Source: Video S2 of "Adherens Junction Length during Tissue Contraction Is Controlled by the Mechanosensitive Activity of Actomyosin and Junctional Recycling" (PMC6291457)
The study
The authors use Drosophila embryos during dorsal closure, when the amnioserosa tissue contracts, to ask how the length of adherens junctions between cells is controlled. They image living embryos, alter endocytosis, and cut or stretch the tissue.

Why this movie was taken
To compare single junctions of different shape after laser dissection with a pulsed 355 nm laser. Both embryos express E-cadherin-GFP (white), which marks adherens junctions. Left panel: a straight junction in a wild-type embryo. Right panel: a ruffled (wavy) junction in an embryo expressing dominant-negative Rab5 (Rab5DN) in the amnioserosa, which impairs endocytosis. Spinning disk confocal imaging; the printed clock runs from -0.8 to 32.8 s over 43 frames, so about 0.8 s per frame if evenly spaced. Time zero is presumably the cut, though this is not stated. Scale bar 2 µm. After a cut, the initial speed of the cut ends is used to estimate relative junctional tension, assuming equal friction between junctions.

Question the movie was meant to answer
How do the cut ends of each junction move after the cut, and does this differ between the two panels?

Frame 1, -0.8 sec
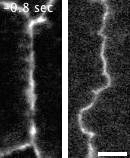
Before the cut, both amnioserosa junctions are holding their neighbouring cells together, but the wild-type junction looks taut and the Rab5DN junction has more length than it needs. E-cadherin binds across the two apposed membranes and connects through catenins to cortical actomyosin, whose contractility can put the junction under tension. As amnioserosa cells contract during dorsal closure, their junctions must shorten or buckle. Endocytosis is one way to remove surplus membrane and adhesion complexes, and Rab5 normally drives vesicle delivery to, and fusion of, early endosomes.

E-cadherin-GFP marks the wild-type junction as a nearly straight line about 8 µm long between two vertices where other junctions meet. Its signal is patchy, with a dim stretch near one vertex; at a negative clock time this is probably uneven cadherin rather than a cut. The Rab5DN junction is continuous but winds through large bends, so its contour exceeds its end-to-end distance, consistent with membrane removal lagging behind cell contraction.

Shape alone does not measure tension. Severing each junction should test it: ends under tension should spring apart, while a slack junction should barely recoil, assuming similar friction.

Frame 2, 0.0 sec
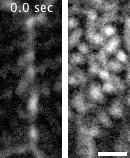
The wild-type junction is already recoiling, so the laser has probably cut it before or during this exposure. Its two vertices have moved about 0.15 and 0.2 µm in opposite directions since -0.8 s, and the dim stretch and cadherin patch beside one vertex move with it. A tissue or stage shift would carry both vertices the same way, so the surrounding cells are pulling the junction apart. With only one frame before this one, background drift is not known. E-cadherin-GFP is blurred along the whole junction and its neighbours, which a local cut would not cause, but the junction itself is dimmest over roughly 1 µm midway between the vertices, probably the cut site.

The Rab5DN junction cannot be followed in this frame, because its line has given way to round blobs spread across the cells on both sides. Cells could not dismantle a junction and scatter its cadherin that far in 0.8 s, so the focal plane or exposure was probably disturbed around the laser pulse. The blobs may be intracellular cadherin or autofluorescent yolk below the amnioserosa; this frame cannot tell which. This junction's tension cannot be judged until sharp focus returns.

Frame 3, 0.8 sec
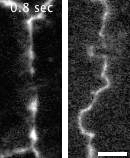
The wild-type junction is severed and springing apart, so it was under tension. E-cadherin-GFP is missing over about 1.5 µm midway between its vertices, leaving two bright stumps. Cadherin-rich stretches on either side of the gap have each moved about 0.4 µm outward from their positions before the cut, while the vertices have moved about 0.25-0.3 µm each. At least half of the opening is therefore recoil, not destroyed or bleached junction. The stumps shorten slightly as they retreat, and the rest of the pull is passed to the vertices.

The Rab5DN junction is back in view with its large bends intact, so it was not dismantled at 0.0 s. It has a similar-sized break, but far less movement: the bend nearest the cut has shifted only about 0.1-0.2 µm, the more distant bends less than 0.1 µm, and the opposite stump hardly at all. Some pull was released on one side, and the spare contour takes most of it up. A faint C-shaped mark now lies beside the break, where no junction ran before the cut, and fainter wisps lie in the wild-type gap; both are probably laser damage. Gap size alone does not separate the junctions, but the movement of surviving landmarks already does.

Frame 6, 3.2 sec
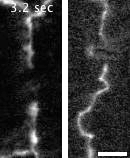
The wild-type junction continues to recoil but is already slowing. Both stumps retreat by roughly 0.3-0.4 µm in 2.4 s, widening the gap from about 1.5 to 2.3 µm, and the opening rate falls within the interval from roughly 0.4 to 0.25 µm/s. The cadherin patches also move away from the cut, and each vertex moves outward by about 0.2 µm, so this is mechanical retraction rather than bleaching. About half of each end's retreat is carried by its vertex; the rest is shortening of the stump. Actomyosin in the stumps and neighbouring cortex is probably pulling against viscous drag.

The Rab5DN junction responds unevenly. One stump stays essentially in place, while the other's tip recedes by about 0.5 µm, mostly in the first 0.8 s; part of that may be lost signal, since its nearest bend moves only about 0.2 µm. That bend and the small kink beside it stay sharply folded, while the distant hook moves less than 0.1 µm. Some local force was present, but the retraction is mostly absorbed by spare length. Total opening is smaller than in wild type, but not absent.

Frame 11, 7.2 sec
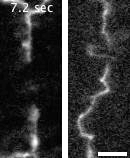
The wild-type junction is still releasing tension, but more slowly. The gap widens from about 2.3 to 3.0 µm in 4 s, roughly half the average rate of the previous interval, as expected when stored pull dissipates against viscous drag. Each vertex moves outward by about 0.2-0.25 µm, while cadherin near the cut ends moves about 0.35-0.4 µm, so the stumps are mostly carried with their vertices but also keep shortening. Neighbouring junctions and cortex are probably drawing the vertices apart now that the junction no longer holds them together.

The Rab5DN junction shows little further retreat. Its clearer stump keeps its end nearly in place, while the bends behind it move only about 0.1-0.15 µm without straightening. The other stump now shows a faint extension toward the cut, probably surviving junction returning to view, too quick for reassembly; part of the earlier opening was therefore lost signal rather than recoil. The C-shaped mark and thin strand beside the break have not moved since they appeared at 0.8 s, although the junction next to them has. That fits a laser mark on something stationary better than a piece of junction.

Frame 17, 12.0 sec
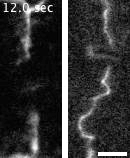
The wild-type junction is still being pulled apart. Its gap widens from about 3.0 to 3.7 µm between the main stump ends, with both ends retreating. The cadherin patches confirm the motion, separating by about 0.5 µm, so it is not just fading tips. At roughly 0.14 µm/s this is slightly slower than over the previous interval: after the faster early recoil, the stumps are creeping with a gradual decay, probably because surrounding actomyosin keeps pulling against drag. One stump develops a faint oblique tail at its cut end, perhaps residual junction or membrane drawn sideways by one of the two cells. The wisp in the gap stays faint and fixed, with no sign of the junction rejoining.

The Rab5DN junction is nearly stationary. Its ends and bends shift by about 0.1-0.15 µm or less, and the bends do not unfold. The C-shaped mark and thin strand still hold their position while the bends creep past them, so they are not being carried by the junction. Little sustained pull appears to act along it.

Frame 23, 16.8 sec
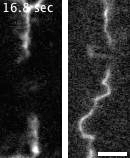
The wild-type junction has used up most of its recoil but is still creeping apart. Its gap widens from about 3.7 to 4.2 µm in 4.8 s, roughly 0.1 µm/s, continuing the gradual slowing. Both sides take part. In the stump with the bright cadherin patch near its vertex, patch and cut end both move outward by about 0.2 µm, so that stump is carried more than shortened. The opposite stump's end retreats by about 0.15-0.2 µm and its cadherin by about 0.1 µm. The remaining motion is probably neighbouring cortex settling into a new force balance.

The Rab5DN junction is essentially unchanged: its ends and bends drift by 0.1 µm or less and its folds persist. Any pull remaining on it is too weak to unfold the spare length.

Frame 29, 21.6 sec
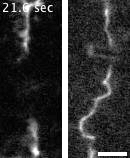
The wild-type junction is still creeping apart, its stumps shortening slightly as well as being carried outward. The gap between the main stump ends widens from about 4.2 to 4.7 µm, but the cadherin patches nearer the vertices separate by only about 0.2 µm. The rest is lost toward the tips, either because the freed junction is contracting or crumpling or because faint E-cadherin-GFP is fading or leaving focus. Cadherin just behind the cut end of the brightest-patch stump also moves, by about 0.25 µm, so at least part of it is real shortening. Tip position alone would still overstate the remaining pull. That stump ends in a broader, slightly bent tip, as expected for junction no longer held straight from both ends. The oblique tail on the other stump thins but stays nearly in place, and nothing bridges the gap.

The Rab5DN junction remains settled. Its cut ends do not separate further, and its bends shift sideways by about 0.1 µm without unfolding. One distant bend looks a little rounder, but its contour is otherwise preserved, so there is still no sign of sustained pull along it.

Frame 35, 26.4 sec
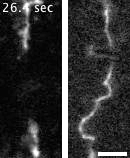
The wild-type junction is approaching a new mechanical balance. Its gap widens by only about 0.2-0.3 µm in 4.8 s, to roughly 4.9 µm, and the vertex-side cadherin patch still in view moves by less than 0.1 µm. The junction's anchoring regions are therefore almost holding their positions, and most of the remaining change is at the cut tips, where slow contraction and fading E-cadherin-GFP cannot be separated. The oblique tail has thinned to a small spot that has moved outward by about 0.1 µm, roughly as far as the stump end beside it, so this remnant probably remains attached and is carried along. Nothing rejoins the two stumps.

The Rab5DN junction still does not recoil. Its cut ends stay about the same distance apart, and its bends drift by about 0.1 µm together, with the hook near the far vertex becoming slightly more angular. A sustained pull would unfold these bends; their persistence suggests the spare contour is still not load-bearing.

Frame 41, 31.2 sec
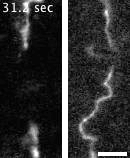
Both cut junctions are now near balance, having started from different mechanical states. In wild type, the stump tips separate by only about another 0.2-0.3 µm, while the vertex-side patch in view holds its position to within 0.1 µm. The remaining pull is therefore about matched by resistance from the surrounding cortex and tissue, and nothing reseals the gap. The oblique remnant continues to move outward by about 0.1 µm, following its stump, which supports a lasting attachment between them.

The Rab5DN junction keeps its bends and a gap of about 1.5 µm; its cut ends shift by 0.1 µm or less over this interval. The C-shaped mark beside the gap fades slightly but has not moved since it appeared, so it says nothing about the state of the junction.

Early recoil followed by decay indicates higher tension in the straight junction. With one example each, and both shape and genotype differing, this comparison cannot separate the effect of ruffling from other effects of Rab5DN.

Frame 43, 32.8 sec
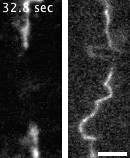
Neither junction moves more than marginally in these last 1.6 s, so both sets of cut ends remain near mechanical balance. The wild-type stumps stay just over 5 µm apart with their cadherin patches in place, and no E-cadherin-GFP bridge forms between them. The Rab5DN junction keeps its folds, and its ends shift by no more than their usual jitter.

The C-shaped mark and its two faint arms still cross the Rab5DN gap exactly where they were at 0.8 s, although the nearby bend has moved by more than half a micrometre since then. Like the fixed wisp in the wild-type gap, it is probably a laser mark on something stationary, not junction linking the stumps. No continuous E-cadherin-GFP line crosses either gap. Cadherin alone cannot show whether all the cortex beneath was severed, and an incomplete cut would itself limit recoil.

The ends' behaviour still fits a taut wild-type junction and a slack ruffled one, but relative tension has to be read from the first seconds. This late balance also depends on how the surrounding cortex and neighbouring cells resist.

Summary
Adherens junctions hold amnioserosa cells together through E-cadherin linked by catenins to contractile actomyosin. As the tissue contracts, junctions must lose length to stay straight, and impaired endocytosis probably leaves surplus; highly wavy amnioserosa membranes under Rab5DN are known from other work [PMC3077405]. At -0.8 s the wild-type junction is straight, while the Rab5DN contour is about 15% longer than its end-to-end distance. By 0.0 s the wild-type vertices are already moving apart, and by 0.8 s both junctions are visibly broken. The wild-type gap opens from about 1.5 µm at 0.8 s to 2.3 µm at 3.2 s, 3.7 µm at 12.0 s and just over 5 µm at 32.8 s, slowing throughout. Cadherin-rich patches move outward with their vertices, so the surrounding tissue was pulling on the junction.

The Rab5DN gap settles near 1.5 µm and its large bends persist. Small shifts add up: the bend near the cut ends about 0.75-0.85 µm from its pre-cut position, against about 0.5 µm for the hook and 0.3 µm for the junction beyond it. That stump therefore compresses along its folds, while a small kink in the opposite stump flattens.

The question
Yes, the ends behave differently. By 0.8 s, wild-type landmarks on both sides of the cut have each moved about 0.4 µm; the gap then opens at about 0.3 µm/s to 3.2 s and creeps afterwards. In Rab5DN only one side moves at first, by 0.1-0.2 µm at the nearest bend, and the ends separate little afterwards. The frames from -0.8 to 3.2 s carry most of the tension information; later frames show the lasting difference.

The movie answers clearly for these two junctions, but only partly for tension. The result fits higher tension in the straight junction, yet there is one example of each, shape and genotype differ together, and friction is assumed equal. One frame per 0.8 s also misses the fastest recoil: amnioserosa hole-drilling elsewhere took initial velocity from the first 0.1 s [PMC3174941].

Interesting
1. Wild-type vertices and patches carry much of the opening. Each side moves outward by roughly 1.2-1.5 µm, while the stumps shorten less. Tension is probably shared with neighbouring junctions and medial cortex. I am confident of the motion, less of its source. Imaging myosin while cutting junctions or medial cortex would test this.

2. The Rab5DN stump folds more tightly near the cut without losing its large bends. Surplus junction may absorb a weak pull, or its bends may be held by attached cortex. Confidence is moderate, because the whole junction also drifts sideways by 0.1-0.3 µm. Cutting ruffled and straight junctions within each genotype, with actin labelled, would help.

3. A faint mark appears across each cut site and stays fixed for the rest of the movie while the junctions move past it. The Rab5DN mark has no counterpart at -0.8 s. I am confident neither is moving junction; laser damage to a stationary layer such as the vitelline membrane is a guess. Z-stacks and cuts away from junctions would test it.

